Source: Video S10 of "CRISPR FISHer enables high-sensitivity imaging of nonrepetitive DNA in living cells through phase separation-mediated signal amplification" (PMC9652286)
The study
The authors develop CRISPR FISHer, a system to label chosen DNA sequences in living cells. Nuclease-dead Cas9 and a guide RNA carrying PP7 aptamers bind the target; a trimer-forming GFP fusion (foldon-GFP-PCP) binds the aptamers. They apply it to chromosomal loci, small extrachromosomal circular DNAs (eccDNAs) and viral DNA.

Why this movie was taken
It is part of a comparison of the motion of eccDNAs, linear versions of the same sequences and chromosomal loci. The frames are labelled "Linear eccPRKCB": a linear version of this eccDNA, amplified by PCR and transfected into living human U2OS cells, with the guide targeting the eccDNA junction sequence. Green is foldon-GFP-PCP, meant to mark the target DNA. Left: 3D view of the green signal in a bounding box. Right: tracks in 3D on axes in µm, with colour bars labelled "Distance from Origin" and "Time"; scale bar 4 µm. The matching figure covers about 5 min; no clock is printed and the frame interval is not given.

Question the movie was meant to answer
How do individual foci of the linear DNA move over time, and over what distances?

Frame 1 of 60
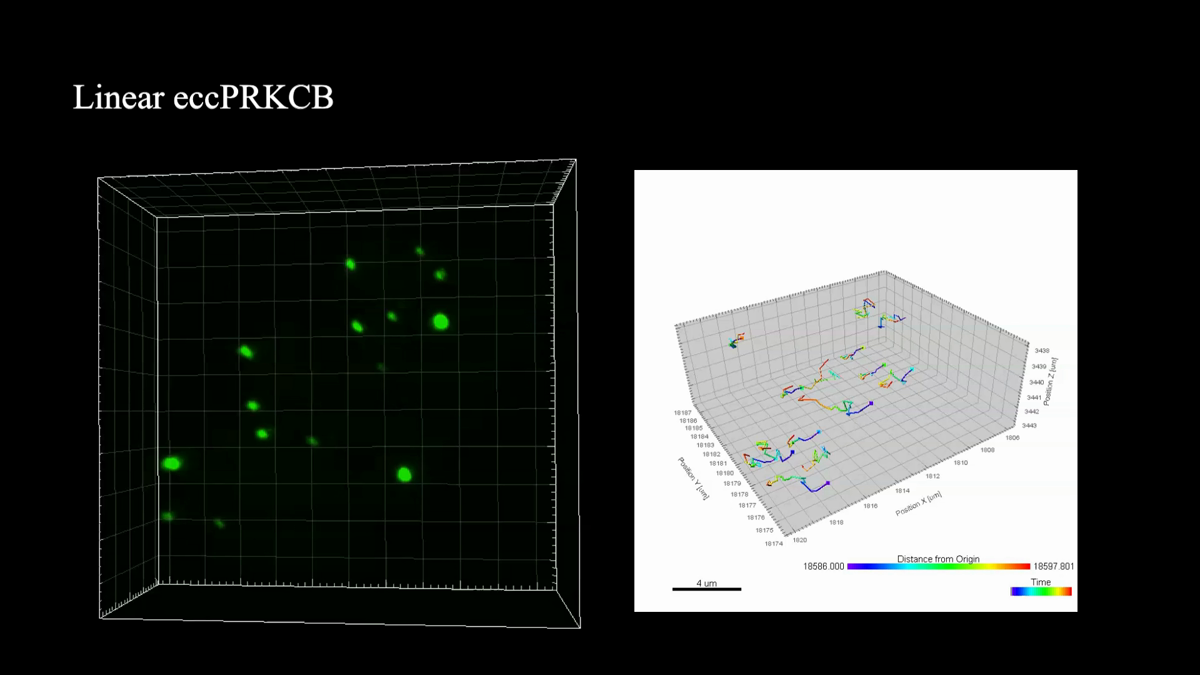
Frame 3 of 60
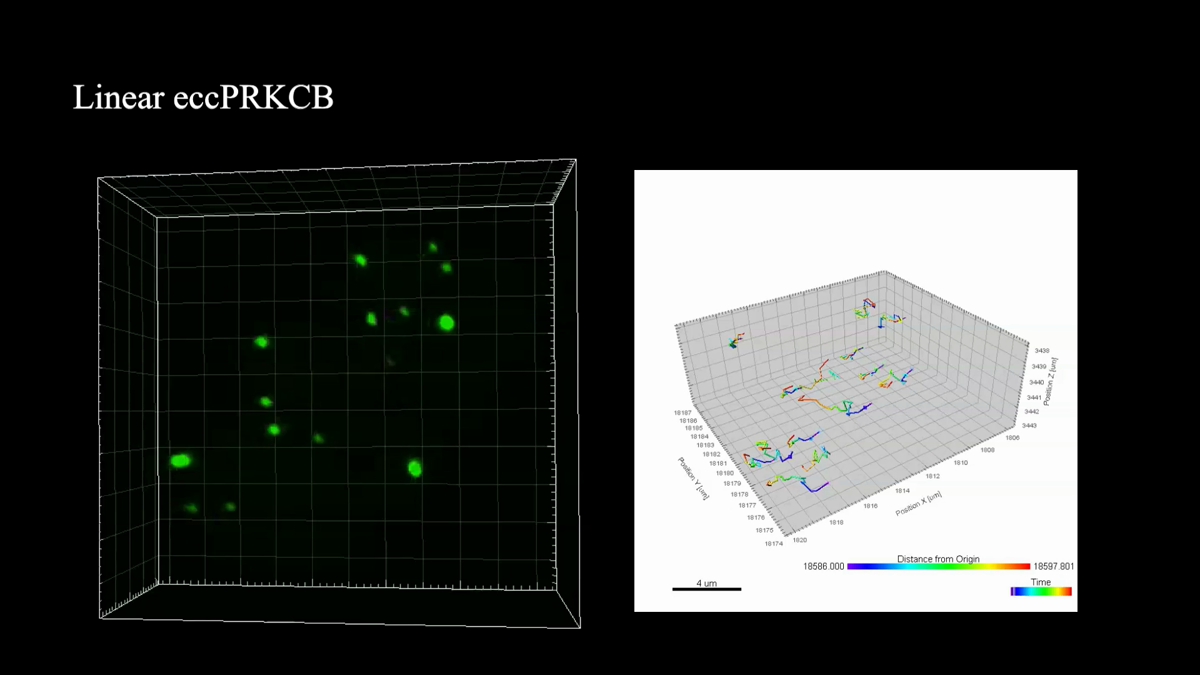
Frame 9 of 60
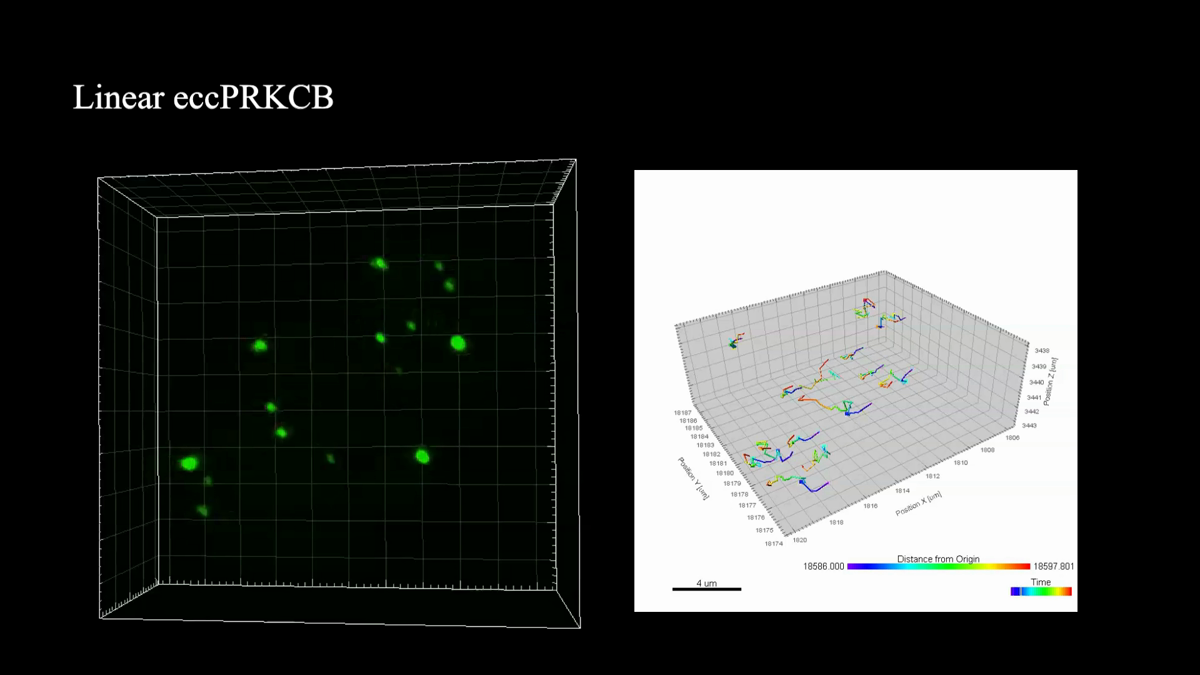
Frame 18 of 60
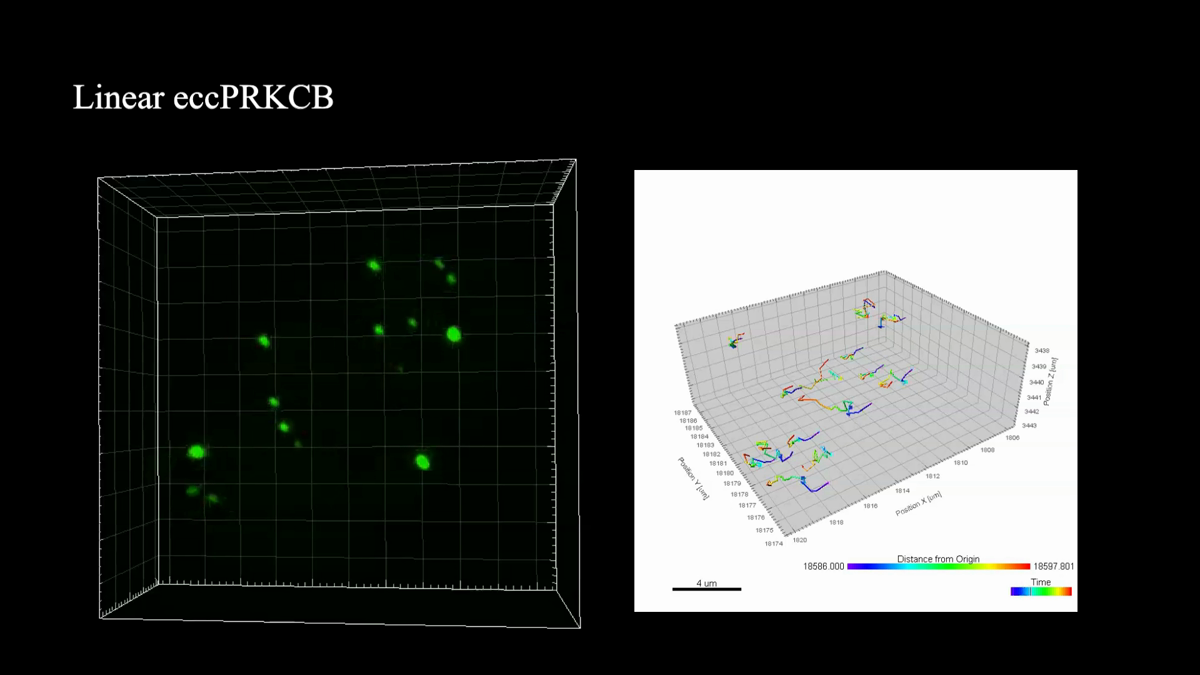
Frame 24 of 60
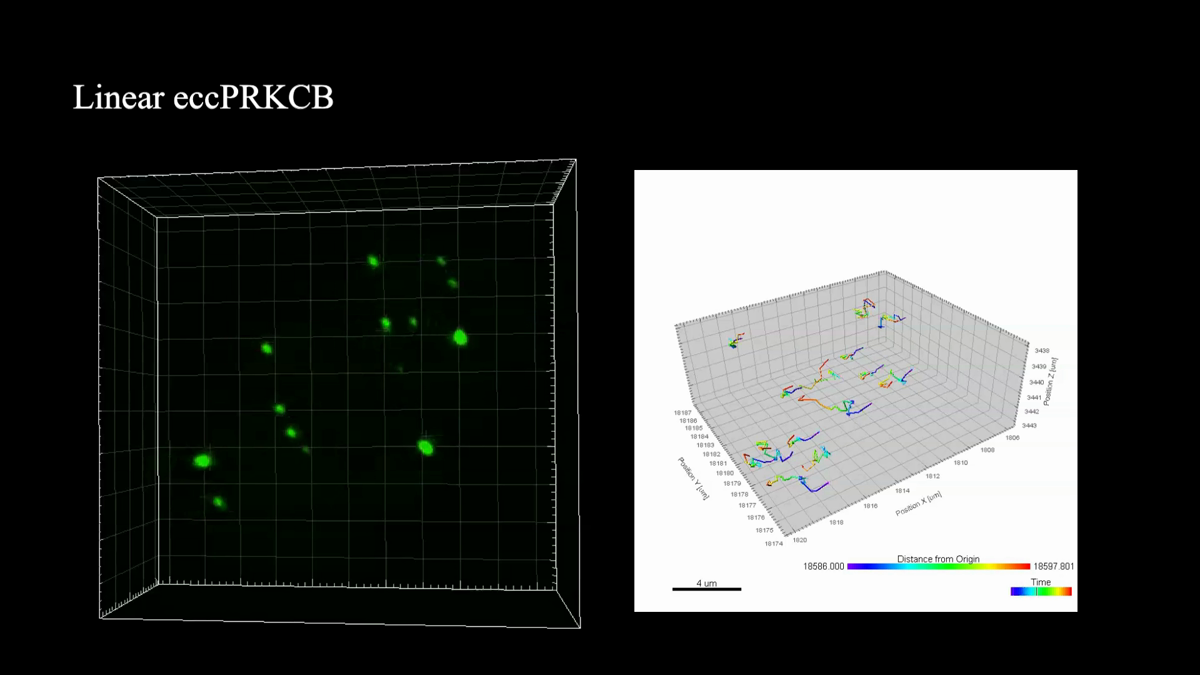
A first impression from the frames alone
Encounters among linear DNA foci run mostly one way: two pairs join, a third nearly does, and none lastingly separates. Seen: the lower left two become one by frames 21-24, the topmost upper right two become one patch by frames 42-45, and a third pair nearly touches at frame 57. The only later opening, at frame 42, closes again. Freely diffusing objects that merely overlap in projection should also separate. Established: cells ligate linear DNA ends, and multivalent trimeric proteins can bridge or condense targets. Inference: fragments may be concatenating by end-joining, or the labels may be coalescing. Either would change cargo size during the recording and bias a comparison with circular DNA, which has no ends to join.

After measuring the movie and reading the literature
Two of three DNA "joinings" are depth overlaps
Of three pairs of glowing DNA spots that seem to join or nearly join in this one cell, two are probably passing one above the other roughly 2 to 3 micrometres apart, and only one pair really comes together, for a reason that was not tested.

The question is whether labelled linear DNA fragments in this nucleus join and stay joined. The decisive tests (original z-stacks, end-blocked DNA, a non-trimerising label, many cells) cannot be run on these files, so cause is untested.

In the flat left view the first reader is right: the lower-left two foci become one, the upper-right two become one patch, and a third pair nearly touches. But only 20 distinct volumes exist, each shown about three times.

The right panel holds depth. Small markers show where the authors' tracker places foci in each volume. I isolated them, calibrated the box from its axis labels and matched markers to foci. For the upper-right pair two markers remain at the last frame, 37 px apart although the foci overlap on the left: roughly 2-3 µm in depth. The third pair is about 2.5 µm apart when it seems to touch. So 2 of 3 encounters in this cell are probably one focus passing above another. Against this, the same calculation gives smaller gaps earlier (0.6-1.7 and 1.2-1.8 µm), uncorrected automatic tracks gave 1.2-1.95 µm at frames 53-60, and matching error equals about 1 µm. The sizes are rough; the separate markers are what I rely on.

The lower-left pair is different. Its markers lie at the same depth within error and become one at frame 23; flux is roughly conserved and the peak nearly doubles by frame 26. It is one spot in 12 of the 13 volumes from frame 23. This is a real approach below the resolution. At frames 42-44 it opens once. Both lobes are as bright as the single spot and flux jumps by about 60%, and an apparently unpartnered focus in linear eccBEND3 doubles the same way, so motion during the z-scan may explain it; yet the tracker placed two spots there, so a true reopening remains possible.

Spots also move apart in linear eccGABRR1, one touching pair from 14 to 44 px, but that view is oblique and I did not check depth there. Circular movies give no usable rate.

The paper plots these tracks in Fig. 6h; the passages I read do not discuss eccDNA foci joining. They do describe a condensate-forming label, so bridging is possible.

I conclude that one-way joining is not established: 2 of 3 encounters are probably a projection effect, and 1 of 3 is an unexplained close association.

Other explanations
All rivals below concern the one real event, the lower-left pair, and none has been tested.

1. END-JOINING / CONCATENATION. For: the pair stays together for 12 of 13 volumes (about 3 min if 15 s each) and flux is roughly additive. Against: one event, no junction data, no end-blocked control; ligation cannot be told from neighbours within about 0.3-0.4 µm. About 5%.

2. LABEL COALESCENCE through foldon-GFP-PCP condensates. For: the paper shows foldon-GFP-PCP with multi-aptamer sgRNA forms condensates in vitro. Against, weakly: in S11 neighbouring spots look in contact for many volumes without fusing, depth unchecked. About 25%.

3. SHARED CONFINEMENT, chromatin neighbourhood or overlap within resolution. For: foci drift together and two-lobed or elongated shapes recur. Against: one compact spot with doubled peak most of the time. About 65-70%.

4. For the frame 42-44 opening: MOTION DURING THE Z-SCAN (one object rendered twice). For: both lobes are about as bright as the single spot and flux jumps about 60%; the lower focus also shows an extra lobe at frame 17; in S9 a focus with no visible partner doubles for one volume at frame 38, lobes 182 and 180 against 175-189 single. Against: the tracker placed two spots there, and maximum-type rendering could hide flux while two foci overlap. About 60%; otherwise it is a true reopening, which also speaks against irreversible joining.

5. Bleaching, focus loss or compression removing one focus. Against: the peak roughly doubles on joining. Under 5%.

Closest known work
Nearest opened: PMC9652286 (source, passages): same data and 3D tracks, condensate-forming label; differs in giving no joining analysis of eccDNA in the passages read. Nothing is left as new beyond one unexplained encounter.
PMC12786294 (BRIGHT, passages): tracks eccBEND3 over 10 s with a cascade label and reports heterogeneous motion; no joining of foci in the passages returned.
PMC8776997 (passages): transfected lacO plasmids form clusters that disperse in mitosis; plasmid, and many of the clusters cytoplasmic.
PMC5863892 (one abstract passage): tagged gRNA can give non-specific foci, so a focus need not be one DNA molecule.
PMC11933904 (not opened, search abstract): barcoded study of concatenation of injected cut transgenes; no live foci.
PMC9728993 (not opened, search abstract): no evidence that glioblastoma ecDNAs routinely cluster.

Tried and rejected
Automatic marker tracking swapped a marker of the upper pair at frames 53-60; I read the marker lists by hand there, and at frame 53 one marker of the pair was not detected. Exact depth values were rejected as approximate because earlier frames give smaller gaps. My first S9 doublet crop missed the focus and was redone. A faint S9 focus seemed by eye to pass close to a bright one at frames 5-8 and lie apart later; the peak finder lost it at frames 5-11, so I do not count it. Circular movies: S8 has about six volumes and foci fade in S3 and S7, so no rate. Searches found no closer live-joining report, but they match titles and abstracts only.

